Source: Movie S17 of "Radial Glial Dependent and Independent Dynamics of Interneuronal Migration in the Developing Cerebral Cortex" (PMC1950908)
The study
The authors film interneurons in the developing mouse cerebral cortex. These cells are born in the ganglionic eminence and enter the cortex. The authors ask how they travel within the cerebral wall and whether radial glia influence their paths.

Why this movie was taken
It belongs to a set recording interneuron movement in different layers; this one shows the cortical plate. It is a live vibratome slice of embryonic day 16 cortex from Dlx5/6-cre-IRES-EGFP mice, in which only interneurons from the ganglionic eminence express EGFP (green). No radial glial marker is shown. Imaging was on an inverted confocal microscope. Printed arrows give orientation: pia up, ventricular surface (VS) down, ganglionic eminence (GE) left, cortex (CX) right. Coloured asterisks were added by the authors to mark individual neurons. Single panel, 58 frames over 7.4 h, so about 8 min apart (calculated; 8 min is stated for a related movie). No clock or scale bar is printed.

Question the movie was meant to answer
How do interneurons in the cortical plate move over several hours, and in which direction does each marked cell travel?

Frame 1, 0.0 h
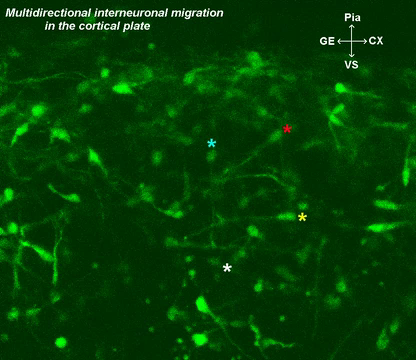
Interneurons born in the ganglionic eminence have already reached the cortical plate, and their EGFP shows them scattered among cells that stay dark, which should include the resident projection neurons and the radial glia whose fibres span the wall from ventricle to pia. From other work, such a neuron migrates by extending a leading process, often branched, that samples guidance cues. The nucleus then jumps forward into it, pulled and pushed by microtubule motors and actomyosin, and the rear retracts. Tangential streams carry these cells into the cortex, and they must later leave the streams to settle in a layer. The movie asks which routes they take once inside the plate.

At this moment the population shares no single axis. Near the pia many cells lie parallel to the surface, while deeper ones are tangential, oblique or radial, and some processes are branched. The red-marked neuron has a long process slanting toward the ventricle and the eminence, the yellow-marked one a process running tangentially toward the eminence, and the cyan-marked one a faint process pointing ventricle-ward. The white-marked cell is not clearly resolved. If these are leading processes, they predict divergent paths, some back toward the eminence, but a process could also be trailing, so only movement of the cell bodies will settle direction.

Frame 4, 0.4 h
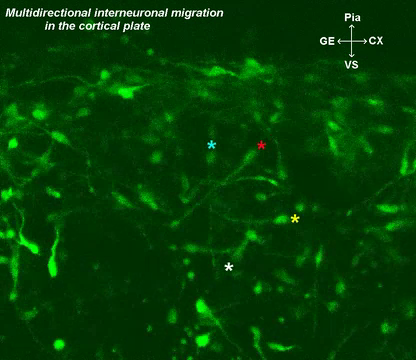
The red-marked neuron's process is now confirmed as leading: the cell body has moved obliquely along it, toward the ventricle and back toward the eminence, while the process has lengthened ahead. Its advance was small at first and larger in the later steps, consistent with saltatory nuclear movement, though four time points cannot define a cycle. The yellow-marked neuron edges toward the eminence, the cyan-marked one barely shifts, and the white-marked one is now easier to see as an oblique cell, with no clear net travel.

Unmarked neighbours take other routes. One on the eminence side travels toward the ventricle and cortex, opposite tangentially to the red cell. Deeper, a club-shaped cell body rises pia-ward into its process, mostly in an early jump. Another neuron sends a thin process cortex- and ventricle-ward while its body stays put, probably probing for cues; extension alone does not commit the nucleus.

Such divergence among close neighbours argues against one shared directional signal dominating here; individual cells probably differ in how they read local cues or substrates.

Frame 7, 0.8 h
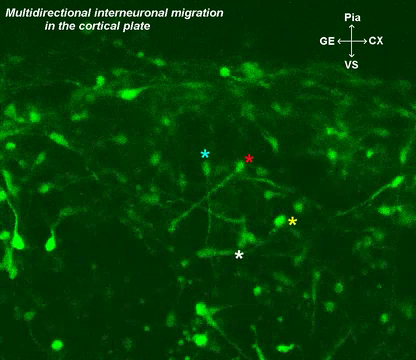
Two phases of nuclear movement are now resolved in the deep, club-shaped neuron on the eminence side. A swelling formed in its pia-ward process, separated from the rounded cell body by a narrow neck; the body then moved up into it, briefly leaving a short tail, which was gone by the end. In other interneurons such a swelling carries the centrosome and Golgi, with microtubule motors pulling the nucleus and rear myosin pushing it; probably the same happens here. Its process bends cortex-ward, so its route may turn.

The cyan-marked neuron now also steps ventricle-ward, mostly in one jump, confirming its process as leading. The red-marked cell continues, but its body gains on a slow tip, so the process shortens. The white-marked cell shifts pia-ward and slightly cortex-ward, with a process apparently reaching pia-ward. The yellow-marked cell barely moves: it rounds up, its long tangential process is no longer traceable to it, and a short oblique one remains, perhaps reorientation or a shift in focus. Opposite radial movements thus coexist in the plate.

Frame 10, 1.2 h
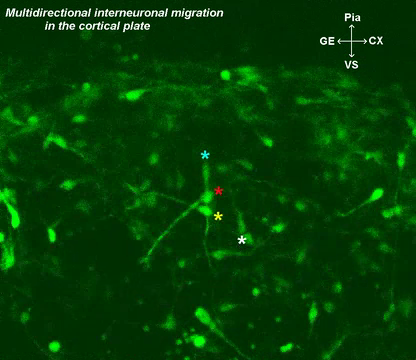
The yellow-marked neuron moves in a fast burst, jumping several cell-body lengths toward the eminence in its first step, then slowing. It follows the long tangential process that the last note could not trace to it, so that process was probably its own leading process, with fine branches now visible far ahead. The quiet period before the jump fits saltatory nuclear movement.

The red-marked neuron uses another balance: tip and body advance together, so its process, now forked at the end, stays long. The cyan-marked cell mainly extends its process ventricle-ward while its body barely moves. The white-marked cell climbs by about one body length: its body, now a radial spindle, slides past the rounded neighbour it had overlapped and ends pia-ward of it. That neighbour hardly shifts, so white's rise is its own.

A second deep neuron at the eminence edge repeats the swelling-then-body sequence, rising pia-ward. Two other neurons travel cortex-ward, opposite to yellow. Red, yellow and cyan now cross closely without visibly deflecting one another, though they may lie at different depths. This supports individually set routes.

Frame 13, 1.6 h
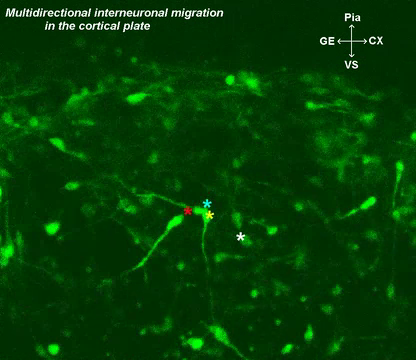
The red- and cyan-marked neurons are in nuclear-movement phases, while the yellow-marked one has paused. The red cell's tip advances first, toward the ventricle and the eminence. Its body then makes two larger steps along the process while the tip stalls, so the process lengthens, then shortens. A short ventricle-ward branch appears behind the tip, probably sampling another route.

The cyan body travels ventricle-ward in each step, ending beside yellow, and its process can now be traced much deeper, so extension did not have to stop for the body to advance. The cells keep their headings through this close encounter, though separate depths remain possible.

Yellow's body hardly moves after its burst, but its branched process still reaches toward the eminence: a pause between jumps, not lost direction. The white-marked cell instead waits and then jumps: its spindle-shaped body stays put while the process just pia-ward of it brightens, and in the last step the body gathers there, compact and nearly a body length higher. That looks like another swelling-then-nucleus stroke, here along a radial route.

A deep unmarked neuron moves steadily toward ventricle and cortex, diverging from red. Timing, as well as direction, thus varies cell by cell.

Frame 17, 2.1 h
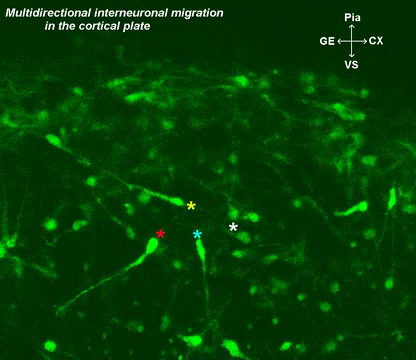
The yellow-marked neuron now shows the full two-stroke cycle in a marked cell. Its rounded body stays nearly still while a thickened swelling sits ahead of it in the process, joined by a thin neck; only in the last step does the body jump to the swelling's position. The pause after its earlier burst was thus partly preparation, probably with the centrosome positioned ahead until motors and rear actomyosin moved the nucleus.

The red-marked neuron's tip surges first, toward the ventricle and increasingly toward the eminence, and the body follows before stalling, leaving a much longer process. The ventricle-ward side branch is no longer visible, so that route was probably abandoned.

The cyan-marked neuron travels ventricle-ward, leaving yellow behind, and its process shortens as the body gains. The white-marked neuron, compact after its jump, only creeps pia-ward behind a thin process. On the cortical side, an unmarked neuron also drops ventricle-ward. After their close encounter, red, yellow and cyan separate on their original headings.

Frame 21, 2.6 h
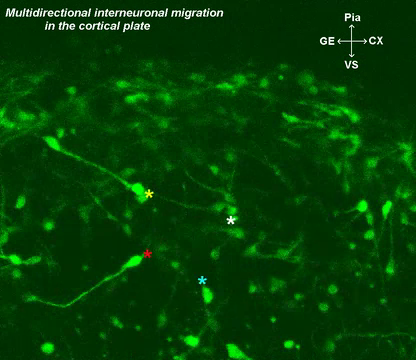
The red-marked neuron changes course by turning its growing tip while its body is still on the old path. Its body follows obliquely toward the ventricle and eminence while the tip advances only a little at first. In the last step the tip extends fast toward the eminence and slightly pia-ward, leaving a sharp bend. Local cues or contacts probably redirected its growth cone; whether the nucleus will follow is still open.

The yellow-marked body jumps toward the eminence early, then slows and rounds up against a dimmer neighbour, completing the stroke its swelling prepared. Its process overlaps a second bright neuron farther along, so ownership of the far end is uncertain.

The cyan-marked neuron advances ventricle-ward in uneven steps, ending compact, its process shortened and faint. The white-marked neuron creeps pia-ward; two thin processes near it now reach eminence-ward, perhaps its own exploratory branches or its neighbours'. At the eminence edge, one neuron descends eminence-ward in steady steps behind its process, nearly parallel to red. It meets a deeper one that stretches a little cortex-ward and then draws back, while a third climbs pia-ward beside them.

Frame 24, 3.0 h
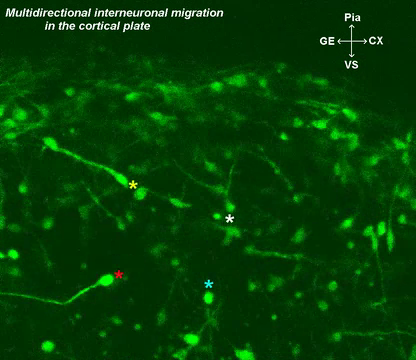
The red-marked neuron's nucleus has jumped first and then crept on: the body takes one large step toward the ventricle and eminence, leaving a thin tail that breaks up and disappears, probably rear contraction and retraction. The bend stays in place while the tip extends eminence-ward beyond the field. The turn is thus kept as a track, though the nucleus has not reached it.

The yellow-marked body stalls, elongates into its process, then steps eminence-ward by under a body length at the end, leaving the dimmer neighbour behind. Behind that pair, another neuron travels the same way along the thin fibre seen earlier, probably its own leading process. The cyan-marked neuron rounds up and nearly pauses. The white-marked one barely advances, keeping its radial process. An eminence-ward process joins it in a fork, but a second body swells in that arm by the end, so the fork is probably two overlapping cells.

On the cortical side, one neuron descends while its close neighbour rises pia-ward, and they end almost level. If both follow radial fibres, which are not labelled here, those fibres could supply an axis without dictating direction.

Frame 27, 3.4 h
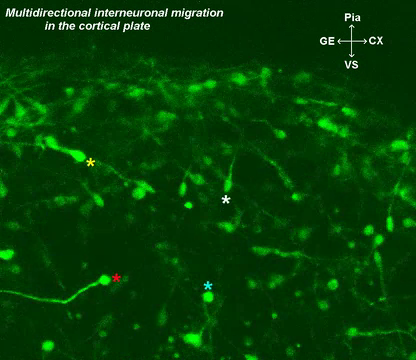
The white-marked neuron breaks its long near-pause and climbs toward the pia. Its body holds still at first, then elongates into its radial process and advances about a cell length or more over the last two steps. The neighbour that overlapped it has now separated and travels toward the eminence along the other arm of the former fork, so two cells that touched leave at a wide angle.

The yellow-marked neuron starts slowly, makes one large jump toward the eminence, then continues more modestly, closing on a bright neuron ahead that barely moves. A follower advances along the path yellow vacated, its thin process reaching ahead of it, so they may share a substrate.

The red- and cyan-marked bodies round up and stall. Red keeps its long, bent process, so its nucleus has paused without losing its polarity.

On the cortical side, one neuron descends while its neighbour keeps rising, and a deeper one moves cortex-ward, opposite to yellow. Local alignment thus does not fix direction or timing.

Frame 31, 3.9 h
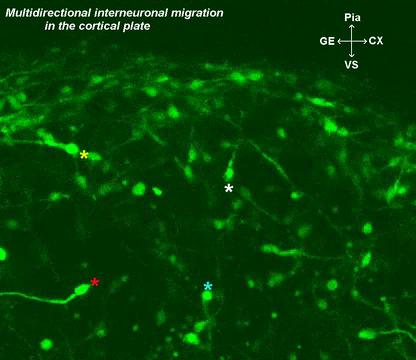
The red-marked neuron ends its pause with a nuclear jump. Its rounded body holds still, stretches into the process and moves well toward the bend in one step, then creeps. The bend stays fixed as the stretch behind it shortens. This supports the idea that the process lays down the route, with the nucleus probably drawn along by motors and rear contraction, but the body has not yet turned.

The yellow-marked neuron only edges eminence-ward. Its follower separates from a stationary bright neighbour in one jump, slows, jumps again and nearly reaches yellow. One neuron can thus close on another along a shared path without both moving in phase. White holds still until a last-step jump pia-ward, with a swelling now ahead of its body. Cyan stays paused, its ventricle-ward process retained.

Beside white, two unmarked neurons overlap and separate, one rising radially, the other apparently veering eminence-ward, though overlap leaves their identities uncertain. Deeper neurons still move cortex-ward, opposite to red and yellow.

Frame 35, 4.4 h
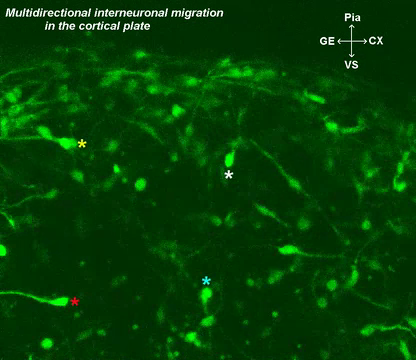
The red-marked neuron's nucleus has now entered the turn, answering the question left open at 2.6 h. Its body moves toward the bend, fastest in the middle of the interval, then slows and aligns with the eminence-ward segment while the kink straightens. The turned process thus set the route, with motors and rear contraction probably moving the nucleus along it.

White's nucleus appears to move into the swelling ahead: the body elongates early, then becomes compact and creeps pia-ward behind a branched process. Yellow advances little, and its follower catches up until their bodies overlap. Cyan stays in place but becomes teardrop-shaped toward the ventricle, perhaps preparing another jump.

On white's cortical side, one neuron jumps obliquely pia- and eminence-ward, while a nearby one apparently moves ventricle- and cortex-ward along a nearly parallel line. A deeper body also travels cortex-ward, its process shortening as it gains on the tip. Similar axes still carry opposite traffic, so orientation alone does not set direction.

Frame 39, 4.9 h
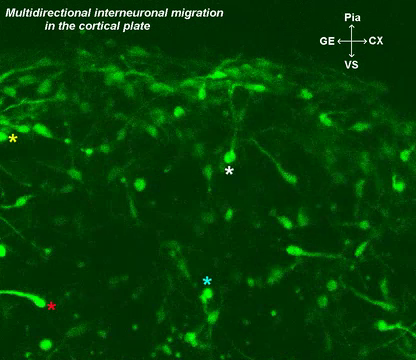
The yellow-marked neuron ends its slow phase with a fast burst, passing the bright neighbour on its eminence side and reaching the field's edge by midway. Crowding did not hold it back. A remaining bright body, probably the follower though the earlier overlap leaves this uncertain, shifts eminence-ward and leaves a thin tail ending in a stationary bulb. The nucleus has thus outrun a rear that has not yet detached or retracted.

The red-marked neuron advances steadily in small steps around the former bend, its process now a smooth arc: nuclear movement need not be saltatory at this sampling. White pauses and rounds up while a radial process above it becomes traceable to the tangential cells beneath the pia; the sharp turn there may belong to another neuron. Cyan's teardrop shape did not lead to a jump.

On the cortical side, one neuron loses its long ventricle-ward trailing process while its body stays nearly in place. Several others edge cortex-ward, so opposite traffic persists.

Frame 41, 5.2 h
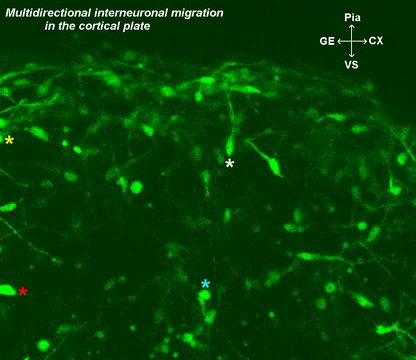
The red-marked neuron switches from a steady glide to a saltatory jump: its nucleus moves eminence-ward in one large step, then slows at the field's edge. A single cell can thus alternate modes, probably as traction ahead and contraction behind fall in and out of step.

White's body lengthens from round to spindle-shaped and edges pia-ward into its radial process, ending its pause. The sharp turn near the pia opens as the tangential cell there shifts eminence-ward, so that turn was most likely an overlap of two cells.

On white's cortical side, a neuron hardly moves, then jumps pia- and eminence-ward, leaving a short tail. The front of its process stays put, with an arm angling cortex-ward now clearer, possibly an alternative route.

Deeper, two neurons move oppositely: one edges cortex-ward behind its process, the other travels back toward the eminence. A thin oblique process lies across the first cell's tip; it runs on past it on both sides, so it probably belongs to another neuron. The follower's rear bulb remains while its connecting tail fades, perhaps severed. Cyan stays paused.

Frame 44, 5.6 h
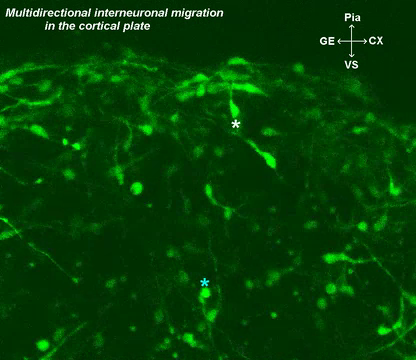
The white-marked neuron leaves its slow phase and climbs toward the pia. It makes two modest advances, stretching into its radial process before the largest step, then becomes a compact teardrop just beneath the tangential cells. The process shortens as the body gains while its upper end stays at that level, suggesting it is anchored or has stalled there. Whether white will turn tangentially is unknown.

Below white, another neuron does the reverse: its process first extends ventricle- and cortex-ward in a curve to a bright neighbour, then its body descends after it. On white's cortical side, the oblique neuron only creeps pia- and eminence-ward. The supposed alternative arm disappears, through retraction or because it belonged to a tangential neuron nearby.

Deeper, one body advances steadily cortex-ward into its process, while on the eminence side a thin process tip grows ventricle- and cortex-ward. Red and yellow leave the field eminence-ward. Cyan remains paused, so opposing routes and independent timing persist.

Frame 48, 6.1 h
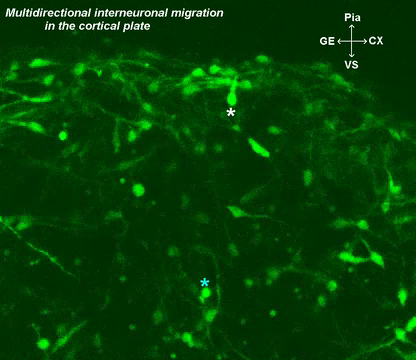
The deep neuron on the cortical side that has been heading cortex-ward now meets one coming the other way. That second body climbs pia- and eminence-ward in a fast late burst along the long oblique process that crosses the first cell's tip, ending almost opposite the first. The oblique process was thus probably the climber's leading process, laid down well before its nucleus moved.

Below white, the descending neuron turns. Its body slides round the curved process early, then points cortex-ward behind a new process. A dim cell beside it runs pia- and cortex-ward, perhaps its former neighbour.

White creeps pia-ward in small steps. Its process shortens and thickens while the upper end stays among the tangential cells, consistent with a held front and motors drawing the nucleus up; it has not turned tangentially. The oblique neuron beside it becomes a spindle as its body moves into the process, whose front barely advances. Cyan stays paused.

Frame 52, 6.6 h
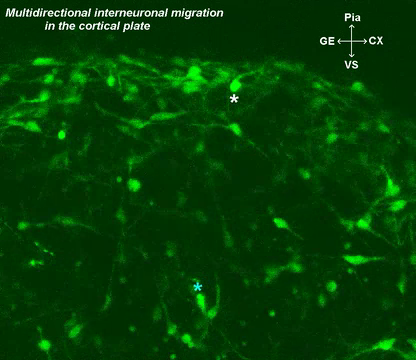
The white-marked neuron now begins the tangential turn that was still open. Its body first climbs in a short step to the tangential cells beneath the pia; a curved process then appears, reaching cortex-ward, while the body nearly stops. As with red, the process probably sets the new route before the nucleus enters it, here in the opposite direction.

The oblique neuron nearby becomes compact and creeps, then jumps in the last step to a small swelling that had stayed in place ahead of it. That leaves a thin trailing process, while its leading process now runs eminence-ward. Facing it, a neuron extends cortex-ward before its body follows.

Below, the neuron that turned glides cortex-ward fairly steadily. Cyan ends its long pause, stretching and shifting ventricle-ward only in the last step, so it had kept its heading.

At the eminence edge, the long deep process beads and breaks into fragments: perhaps a failed or severed process, though focus may contribute.

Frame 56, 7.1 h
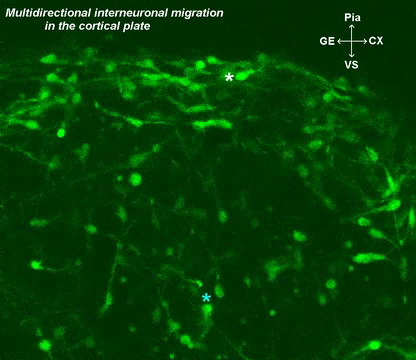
The white-marked neuron completes its turn from radial to tangential. Its body stretches obliquely into the curved process by mid-interval, then lies parallel to the pia, pointing cortex-ward. As in red, a process bent first and the nucleus followed, probably moved by motors and rear contraction.

The oblique neuron's trailing process fades in the first step and is gone by the second. Its body only creeps eminence-ward while the process ahead swells until the two form a thick bar, probably preparing a nuclear jump. Just pia-ward of it, another neuron passes cortex-ward, slowly and then in one last-step jump.

Cyan drops ventricle-ward early, then slows. Its touching neighbour does the opposite, jumping pia-ward along its long process before creeping, so close neighbours still choose opposite radial directions.

At the eminence edge, the last beads of the broken process disappear. Beside them, small bright spots that had lain off its line merge into a compact body with a cortex-ward process. This is most likely a separate neuron coming into the focal plane, so it does not tell us whether the broken process was severed or only left focus.

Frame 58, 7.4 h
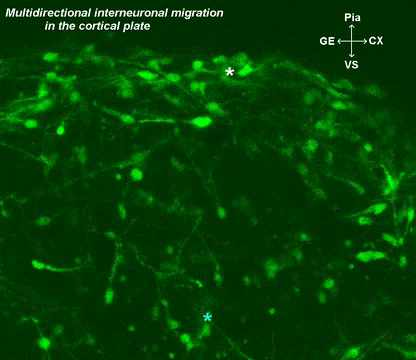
The oblique neuron completes the nuclear jump its swelling foreshadowed: in the first step the thick bar collapses into one compact body at its eminence-ward end, the former rear disappears, and movement then slows. Rear actomyosin contraction and a forward motor pull probably act together here.

Cyan makes another quick ventricle-ward jump, then stops, while its neighbour waits and rises pia-ward only in the last step, so even cells this close are not synchronised. White creeps little, still angled cortex-ward among the tangential cells. At the eminence edge, a neuron's cortex-ward process lengthens and thickens while its body stays put. Near the cortical edge, two close neighbours move in opposite tangential directions.

The movie therefore ends without a common heading: red and yellow left eminence-ward, cyan descended, and white rose and turned cortex-ward. Each cell probably interprets local cues through its own polarity; radial glial guidance cannot be tested without a glial label.

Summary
Interneurons born in the ganglionic eminence travel through the cortical plate by extending a leading process and then moving the nucleus into it. At 0.8, 1.6 and 2.1 h a swelling formed ahead of the cell body, which then jumped into it. From other work, the swelling carries the centrosome and Golgi, and actomyosin behind the nucleus pushes it forward [PMC10538647]; probably the same happens here, but neither was imaged.

Timing differed between cells. Yellow moved toward the eminence in bursts (1.2, 2.1–2.6, 3.4 and 4.9 h) and left the field. Red descended obliquely eminence-ward, bent its process at 2.6 h, took its nucleus round the bend at 4.4–4.9 h, then left. Cyan descended until 2.7 h, paused until 6.5 h, then descended again. White rose pia-ward by about a body length at 1.2 h and again at 1.6 h, crept, climbed from 3.4 h, and turned cortex-ward beneath the pia at 6.6–7.1 h. Unmarked neighbours moved along similar axes in opposite directions. Rounded, non-migrating cells drifted by only about one cell-body width over the whole movie, whereas the marked cells travelled roughly ten or more, so slice drift does not explain these journeys.

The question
The movie answers this clearly for the marked cells: plate interneurons move in several directions, usually alternating advances with pauses. Red travels obliquely toward the ventricle and eminence, then turns eminence-ward; yellow travels eminence-ward and also somewhat pia-ward; cyan goes ventricle-ward; white goes pia-ward, then cortex-ward. The frames at 0.0, 1.6 and 3.9 h show red, yellow and cyan converging and separating; those at 3.9, 5.6 and 7.4 h show white's ascent and turn. White is too dim to place well in the first frame. Four cells in one slice cannot give population proportions, and depth movement is unresolved; a companion movie of the set (S16) also shows marked plate cells dispersing in different directions. Radial glial influence is not answered, because no glia are labelled.

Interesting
1. Processes bent before the nucleus turned: red (2.6–4.9 h) and white (6.6–7.1 h). The front may choose the route. I am confident of the order in red, moderately so in white among crowded cells. Laser-cutting the bent tip, with centrosome and nuclear reporters, would test whether the nucleus still turns.

2. Cyan kept its ventricle-ward heading through a pause of nearly four hours. Polarity may persist without nuclear movement, or an obstacle may have held it. The pause is clear; the cause is unknown. Imaging centrosome position and myosin activity during pauses, with surrounding cells labelled, could separate these.

3. Close neighbours moved oppositely along similar radial axes, such as cyan and its neighbour at 6.6–7.4 h and a pair on the cortical side at 2.6–3.4 h. A shared substrate could supply an axis while each cell sets direction. The opposite movement is fairly certain, a shared substrate speculative. Labelling radial glia in three dimensions, then disrupting their fibres or Cxcr4 signalling, would test axis and direction separately.

